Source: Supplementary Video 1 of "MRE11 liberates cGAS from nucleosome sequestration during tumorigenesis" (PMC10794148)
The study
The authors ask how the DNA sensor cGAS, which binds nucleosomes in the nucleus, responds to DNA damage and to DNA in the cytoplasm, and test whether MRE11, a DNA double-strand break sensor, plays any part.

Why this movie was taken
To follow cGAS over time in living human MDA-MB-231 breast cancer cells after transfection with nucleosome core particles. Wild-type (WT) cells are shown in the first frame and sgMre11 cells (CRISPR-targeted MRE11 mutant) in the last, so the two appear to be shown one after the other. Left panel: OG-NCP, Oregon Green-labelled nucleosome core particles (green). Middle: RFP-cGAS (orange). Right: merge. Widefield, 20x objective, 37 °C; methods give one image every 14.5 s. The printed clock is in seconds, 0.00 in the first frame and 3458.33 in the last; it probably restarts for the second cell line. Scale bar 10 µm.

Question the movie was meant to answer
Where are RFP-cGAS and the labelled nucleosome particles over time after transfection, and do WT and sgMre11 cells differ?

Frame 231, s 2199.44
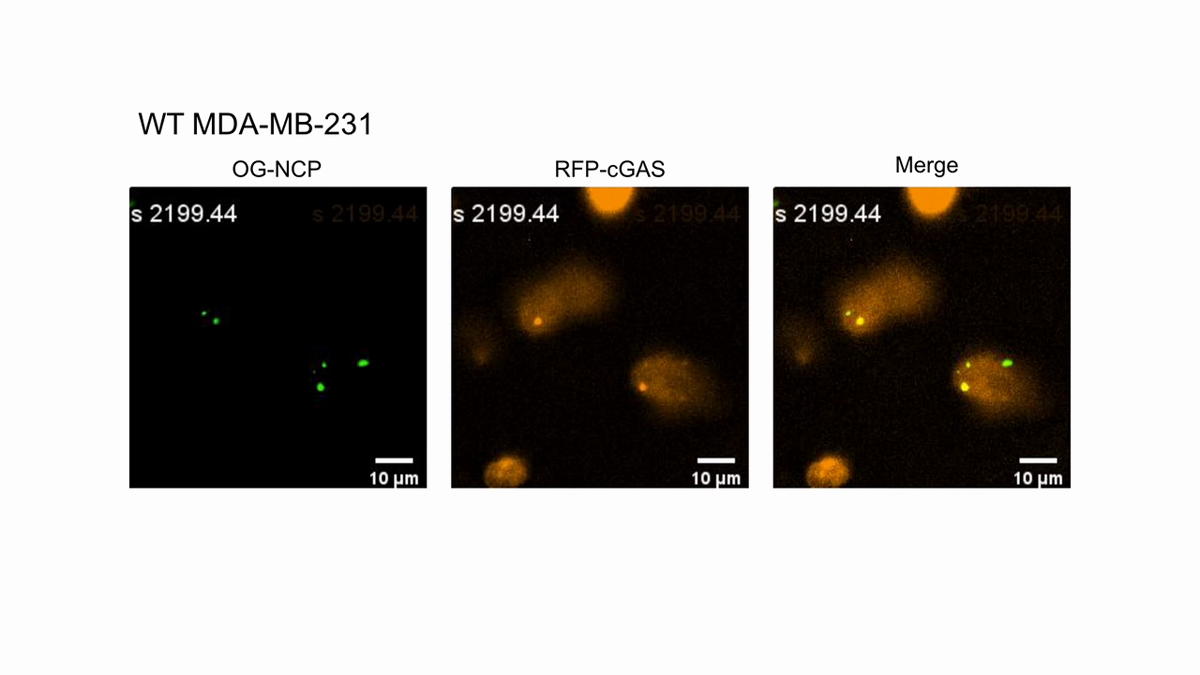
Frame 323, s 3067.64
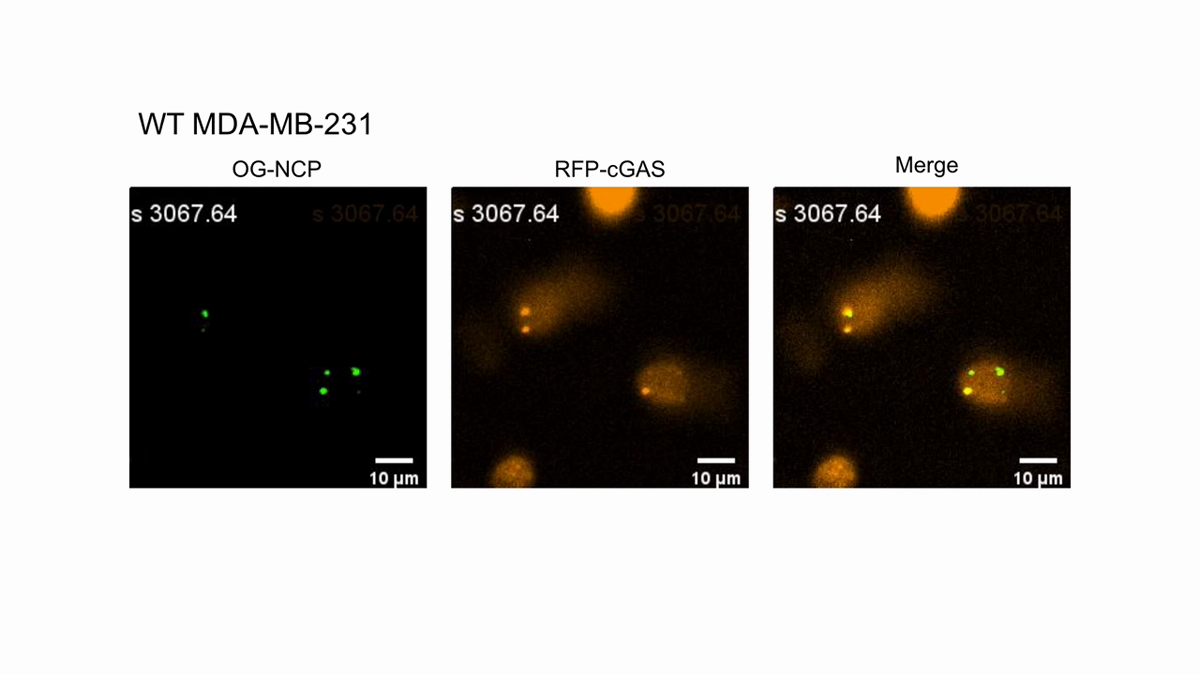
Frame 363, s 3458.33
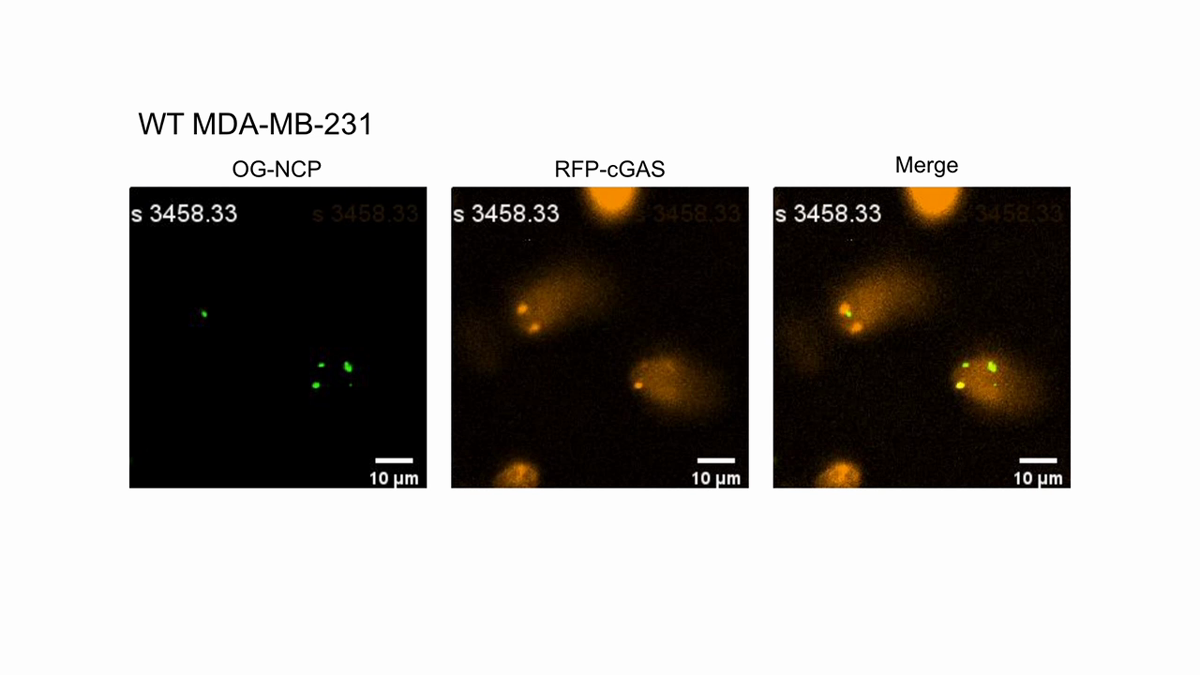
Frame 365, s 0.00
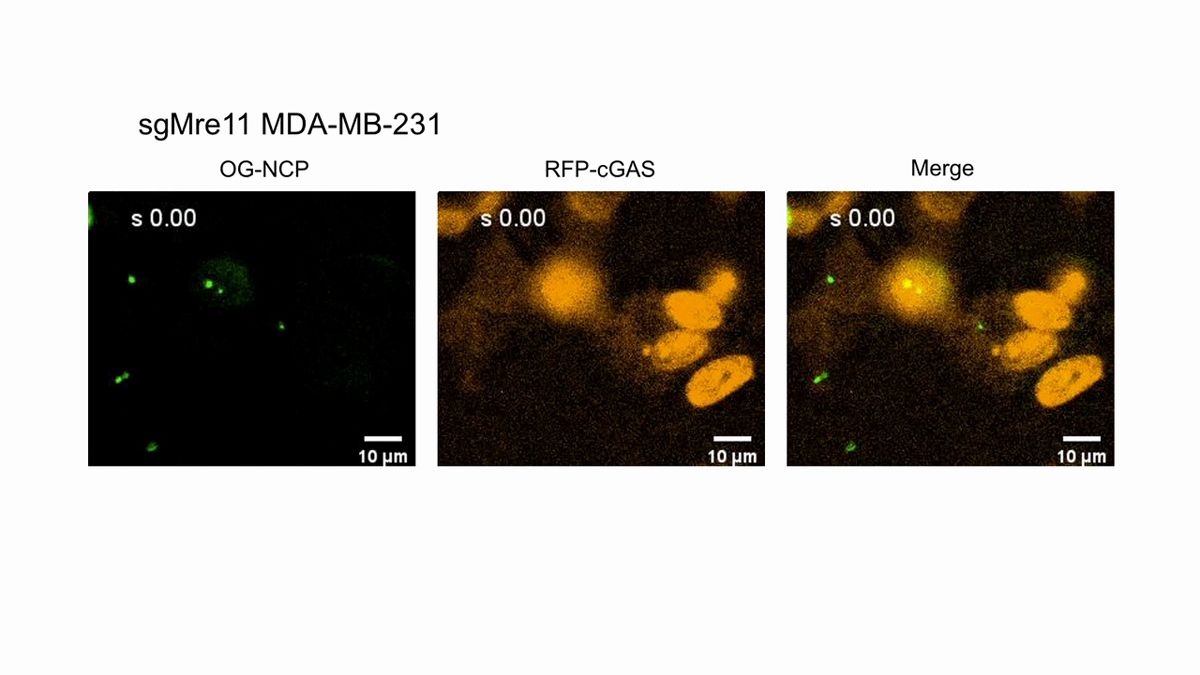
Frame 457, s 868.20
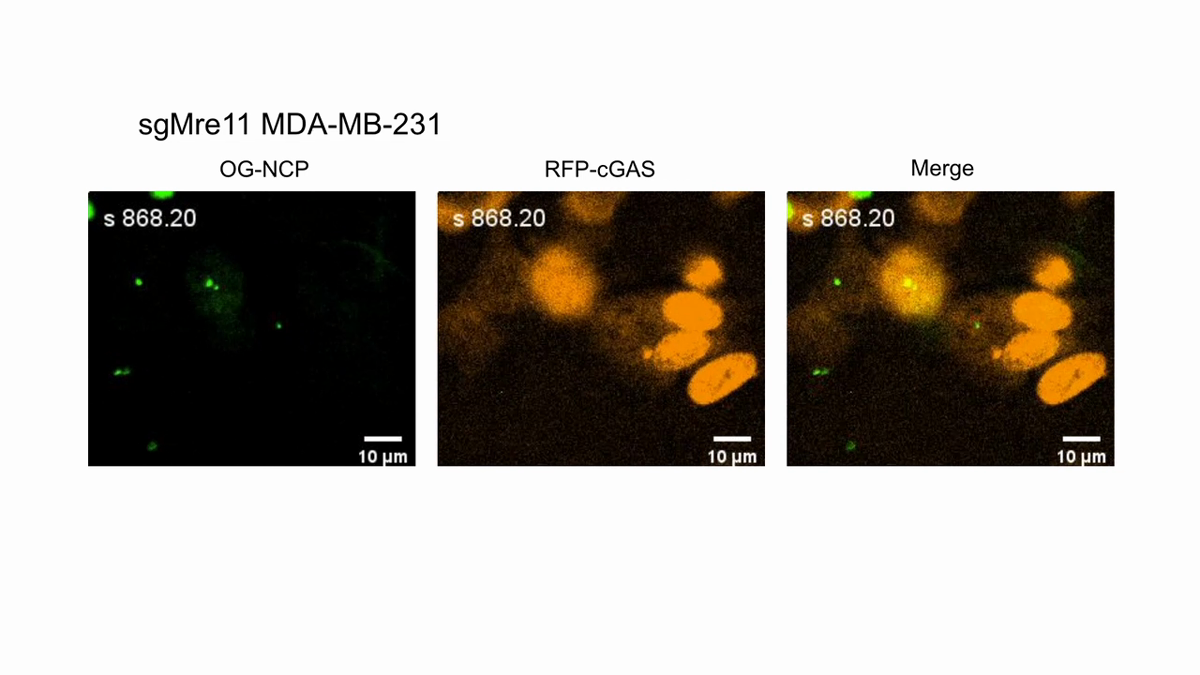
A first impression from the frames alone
A cGAS focus outlives the nucleosome label on which it formed. Seen: the inner particle carries both signals around 2170 s, loses detectable OG-NCP between about 2600 and 2940 s, yet keeps a clear RFP-cGAS focus to 3458 s. Particles in the compact cell keep their label, which argues against general bleaching. Inference: labelled histones may be stripped or degraded while DNA stays, or cGAS may persist in a condensate. Removing histones would matter because, from established work, the nucleosome surface inhibits cGAS; focus drift affecting label alone is less likely but local quenching is possible.

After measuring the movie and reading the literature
CGAS spot stays after its particle's label fades
In one wild-type cell, a spot of the DNA sensor cGAS formed on a fluorescently labelled particle and stayed about as bright for some eight minutes after that particle's label had faded below what the movie displays; why the label went, and what it marked, is not settled.

What could not be tested comes first: there is one dye, no z-stack, no raw data and no second movie, so the cause of the label loss and any role of cGAS in it are open.

The cell's DNA sensor cGAS gathers into bright spots on foreign DNA. In one of three bright wild-type spots, the first reader's observation is clearly right. Green label and RFP-cGAS appear together at about 2050 s. Green then falls from about 4900 at 2448 s to 61 at 2984 s, with weak returns near 3060 s, and is 0-5 grey levels after about 3230 s. RFP stays near 110-133 at the sampled late times, apart from a dip at 3213 s. The green spot keeps its width as it dims, and the RFP spot keeps its width until green is nearly gone, so blurring does not explain the main fall. Focus may still contribute: green correlates negatively with RFP width (-0.51 raw, -0.35 detrended), and RFP broadens later.

A second spot in the same cell parts from its label, but a green dot remains 1-2 um away, so it may be two particles separating. The third spot, in the other cell, keeps both signals; so do two more particles there. General bleaching is excluded.

I withdraw one argument. Fading particles in the MRE11 mutant seemed to show that label loss needs no cGAS spot. The added test shows that they broaden as they dim (4-5 to 9-14 px), so defocus or dispersal is likely. They neither support nor exclude a role for cGAS.

The label itself is disputed. Movie title and Methods say Oregon Green on histone H2B. Extended Data Fig. 4 shows the same field as Alexa 488 DNA. By eye its wild-type green row also runs in reverse order to the movie; the movie's own channels agree at the same time and not in mirrored time. The reversal is inference from a small JPEG. If it is right, a faint tail in that figure suggests a little label remained near 3050 s.

I favour loss of labelled cargo with cGAS left on dim or unlabelled DNA (about 50%). Green focus drift, histone stripping, a DNA-free aggregate and quenching remain. The nearest paper opened shows live cGAS-DNA spots forming and fusing, with no spot outliving its label in the passages read. What is left as new is a single clear case whose meaning is open.

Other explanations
1. Green-only focus drift (about 15%). For: dips and partial recoveries; r = -0.35 to -0.51 with RFP width; hard black clip. Against: green width constant during the main fall, RFP width unchanged at about 2983 s.

2. Histone removal with DNA and cGAS left (about 10%). For: fits if the dye is on H2B; loss follows cGAS arrival; no in-place loss of this kind in 5 sgMre11 particles. Against: lower-left focus keeps label for about 26 min with cGAS; label identity contradicted by the paper's own figure; dual-labelled nucleosomes stayed intact at 12 h in another system.

3. Self-sustaining cGAS aggregate after DNA is gone (about 10%). For: RFP flat after label loss. Against: droplets abolished by Benzonase in vitro; a gel or insoluble aggregate is not excluded.

4. Quenching or energy transfer to RFP, or acid quenching (about 10%). For: local, in place, near a bright RFP spot. Against: green rises with RFP arrival, then falls at constant RFP.

5. Two overlapping particles separating (about 5% for the inner focus, likelier for the second). For: three green particles seen in this cell at frame 251, one leftover dot. Against: no separate green dot leaves the inner focus in the frames viewed.

6. Bleaching, desynchrony, splicing: excluded.

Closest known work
Nearest opened: PMC9417938 (passages read). Same: live cGAS puncta on transfected labelled DNA that form, fuse and exchange. Differs: in the passages read no focus outlives its label; Benzonase abolishes droplets in vitro. Left as new: one live case of a bright cGAS focus staying after its cargo's label is gone from view.

PMC7505961 (passages read): DNA/histone dual-labelled nucleosomes intact at 12 h in HeLa cells, and colocalised with cGAS in L929 puncta; fixed, no lipid reagent, no time course.
PMC10794148: source.
Abstracts only, not opened: PMC9314330, PMC11420187 (TREX1 and cytosolic DNA), PMC9894866 (cGAS and micronuclei).
Eight searches of titles and abstracts found no report of this; that is a limited search.

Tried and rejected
- General bleaching, splicing, desynchrony: rejected.
- Simple blurring for the main fall: disfavoured by constant green and RFP width; the negative correlation with RFP width is kept as evidence of some focus effect.
- My earlier use of sgMre11 fading as proof that label loss needs no cGAS: withdrawn, those particles broaden as they dim.
- Raising gain: nothing after about 3230 s, but the panel is clipped to black.
- Frame 335 green reading (136): probably the displaced neighbouring dot; not counted as label return.
- First spot detection caught the panel edge; repeated inside a box.
- Cell-outline versus green position test is weak (r = 0.54, steps 0.25), though mirrored time gives -0.12.

